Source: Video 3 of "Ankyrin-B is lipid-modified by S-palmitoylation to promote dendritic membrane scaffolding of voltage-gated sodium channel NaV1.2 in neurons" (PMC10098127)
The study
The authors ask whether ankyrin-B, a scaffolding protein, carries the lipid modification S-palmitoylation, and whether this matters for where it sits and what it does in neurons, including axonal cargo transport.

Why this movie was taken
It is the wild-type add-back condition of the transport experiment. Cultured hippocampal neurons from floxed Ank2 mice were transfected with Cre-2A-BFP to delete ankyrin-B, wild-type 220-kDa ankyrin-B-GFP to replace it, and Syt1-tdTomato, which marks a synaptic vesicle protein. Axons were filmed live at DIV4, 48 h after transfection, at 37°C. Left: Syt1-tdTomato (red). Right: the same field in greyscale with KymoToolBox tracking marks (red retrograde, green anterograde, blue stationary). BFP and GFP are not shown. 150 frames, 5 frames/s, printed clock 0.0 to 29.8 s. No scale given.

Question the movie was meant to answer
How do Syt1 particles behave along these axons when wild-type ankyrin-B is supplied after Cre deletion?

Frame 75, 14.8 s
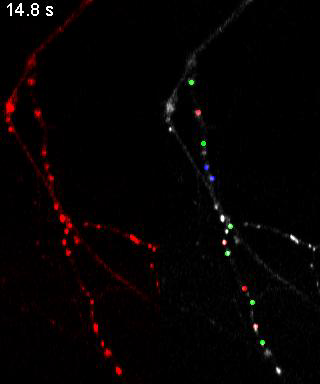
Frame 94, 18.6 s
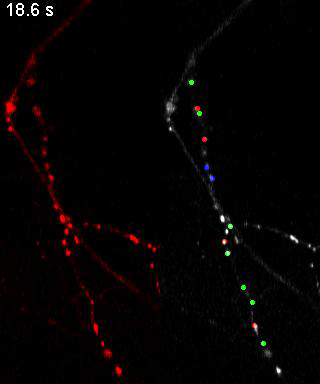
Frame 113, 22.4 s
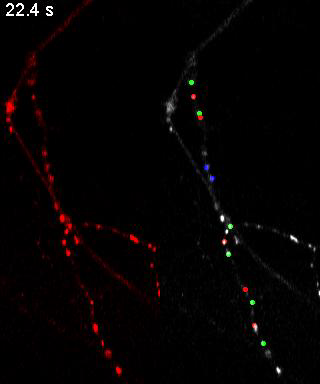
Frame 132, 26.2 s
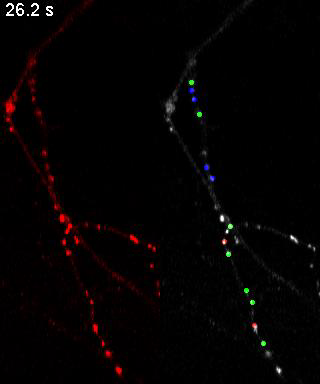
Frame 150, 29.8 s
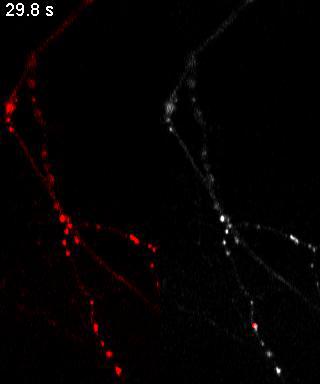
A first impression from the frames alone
The reversing Syt1 carrier appears to repeat the same excursion between the same two limits, with a cycle of about 7 s. Seen: the tracked carrier turns at about 17 s, 20.5-21 s, 23.6 s and 27.4-28 s. Judged by eye on the contact sheets, the mark at 24.6, 25.4, 26.2 and 27.2 s lies almost exactly where it lay at 17.8, 18.6, 19.4 and 20.4 s, and the next upward leg begins in the same way. Both upper turning points nearly coincide, as do both lower ones, while the resident bead below holds still. The notes call this repeated reversal, but random motor switching would not be expected to reuse both limits and the same timing. Inference: the carrier may be confined between two fixed features, such as microtubule ends, obstacles or an elastic tether, or kinesin and dynein may alternate in a self-sustained cycle. The first excursion (about 9-17 s) was longer and slower, and only about two cycles are seen, so chance remains possible. The Syt1 signal is dim late in the movie, so the later turns lean on the tracking mark.

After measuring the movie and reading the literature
Carrier shuttles twice within one short axon segment
One vesicle carrier in one nerve fibre runs back and forth about twice over the same 2-3 micrometre stretch, but only its lower turning place is closely reused, and two cycles in a single carrier cannot show a clock or a trap rather than ordinary random reversal.

What the claim most needs is more cycles, more carriers and a microtubule marker; none exists in these files. It rests on 1 carrier, 1 cell and 2 cycles, and one part of it failed: the upper limits differ.

Synaptic vesicle carriers are pulled both ways along axons, so zigzags are expected. The first reader thought that one carrier reused both turning places and the same timing. The movement itself is real. The unmarked Syt1 panel shows one carrier zigzagging on a stable field, and the ankyrin-B-GFP movie of the same field shows the same path, with peaks within about 1-2 px at most turns but about 3 px apart near 28 s.

The lower turns lie 2 px apart (47.8 and 45.8), or about 4 px in a smoothed GFP track. The upper turns lie 5 px apart (35.2 and 30.2), about a third of a leg and far outside the fitting error. The resemblance came from the downward legs, which superimpose at a lag near 7 s (r=0.92). Earlier, the same carrier turned near 50 and 58-60 px and then sat at 39-40 px for about 4.5 s, so neither limits nor period held throughout.

Two features were missed. A faint resident spot sits at 45-47 px and stays when the carrier leaves; 2 of 2 downward arrivals turned there, but the 1 upward crossing did not. The shuttled stretch is also GFP-rich compared with the thin stretch upstream, which the carrier never enters. This gives mild support for local confinement; its nature is untested.

Chance is not settled. Random legs give limits this close in 15-38% of tracks if any window may be chosen, but in 2-10% with timing added, and a match of the whole trace in 0.6-4.3%. With about 20 reversing tracks to choose from, 0.1-0.9 such matches are expected. By eye, 0 of 3 other Syt1 movies show a matched double cycle.

The source paper plots this track in Fig. 5A and Fig. 5C and counts a reversing class in Fig. 5B and 5D; the passages I read do not remark on repetition. The nearest opened paper finds vesicle precursors in worms reversing slightly more often at microtubule ends; purified opposing motors reverse without regulators. What remains new is one double cycle in one mouse carrier. I favour ordinary reversal, perhaps with a preferred stop at the spot (inference); confinement stays possible, and a clock is not supported.

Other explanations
(a) Confinement between fixed features (microtubule ends, thin neck upstream, bead or crossing neurite downstream): about 0.22. For: 2 of 2 downward arrivals turned at the resident spot and the carrier never entered the thin GFP-poor stretch at 13-24 px. Against: 1 of 1 upward crossing passed the spot without reversing; the upper turns lie 5 px apart and about 2-7 px inside the 28 px border; it paused at 39-40 px once and later ran through it. The GFP-rich segment could be caliber, membrane or an overlapping faint neurite, and its upper edge lies near a 16-px codec block border (y=272), although a light gap upstream also appears in the paper's Fig. 5C kymograph. (b) Motor cycle or elastic tether with a 6-7 s period: about 0.04. For: r=0.92 at lag 7.0 s. Against: two cycles only, turn-to-turn intervals of about 1.6, 8, 3.6, 2.6 and 3.9 s. (c) Two carriers swapping at the resident spot: about 0.04. A swap cannot be excluded, but brightness rises on arrival and falls on departure. (d) Drift, tracking-dot, splice or bleaching artefact: about 0.02 or less; the raw panel, second colour and drift measure argue against it. Bleed-through could make Movie 5 a weaker witness, although static spots differ in colour ratio.

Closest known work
Nearest opened: PMC7873188: synaptic vesicle precursors in C. elegans pause at recurrent microtubule-end sites and reverse there in about 5% of cases versus under 2% at random sites. Same: preferred places for turning. Differs: population counts in worm, no single carrier shuttling twice. What is left as new is only one mouse carrier showing two similar cycles, with the lower turn at a resident spot. PMC10662051 (opened): dynein plus kinesin-3 on vesicles in vitro give runs, pauses and reversals without regulators; explains zigzags, not reused limits. PMC10098127 (source; opened in part): same track plotted, reversing class counted, repetition not discussed in what I read. PMC9232216 (not opened, abstract only): oscillation of a cross-linked axonemal dynein-microtubule complex; a different system.

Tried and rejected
Drift (0.05 px or less). Repeated frames (minimum frame difference 1.42). Tracking-dot artefact (unmarked panel). A first automatic retrack jumped to the resident spot near 23.6 s, gave a false upper turn of 34.5 px in Syt1, a red-green correlation of only 0.36 and poor lag correlations; set aside for direct peaks in both colours. Clock: earlier turns irregular. Chance: checks, neither decisive. Colour-flip counts are rough because nearly still beads also flip colour. Not run: a null for staying inside the segment, an automated double-cycle search in Movies 1, 2 and 4, and Movie 6. Cannot be run on these files: longer filming, microtubule-end or membrane markers.

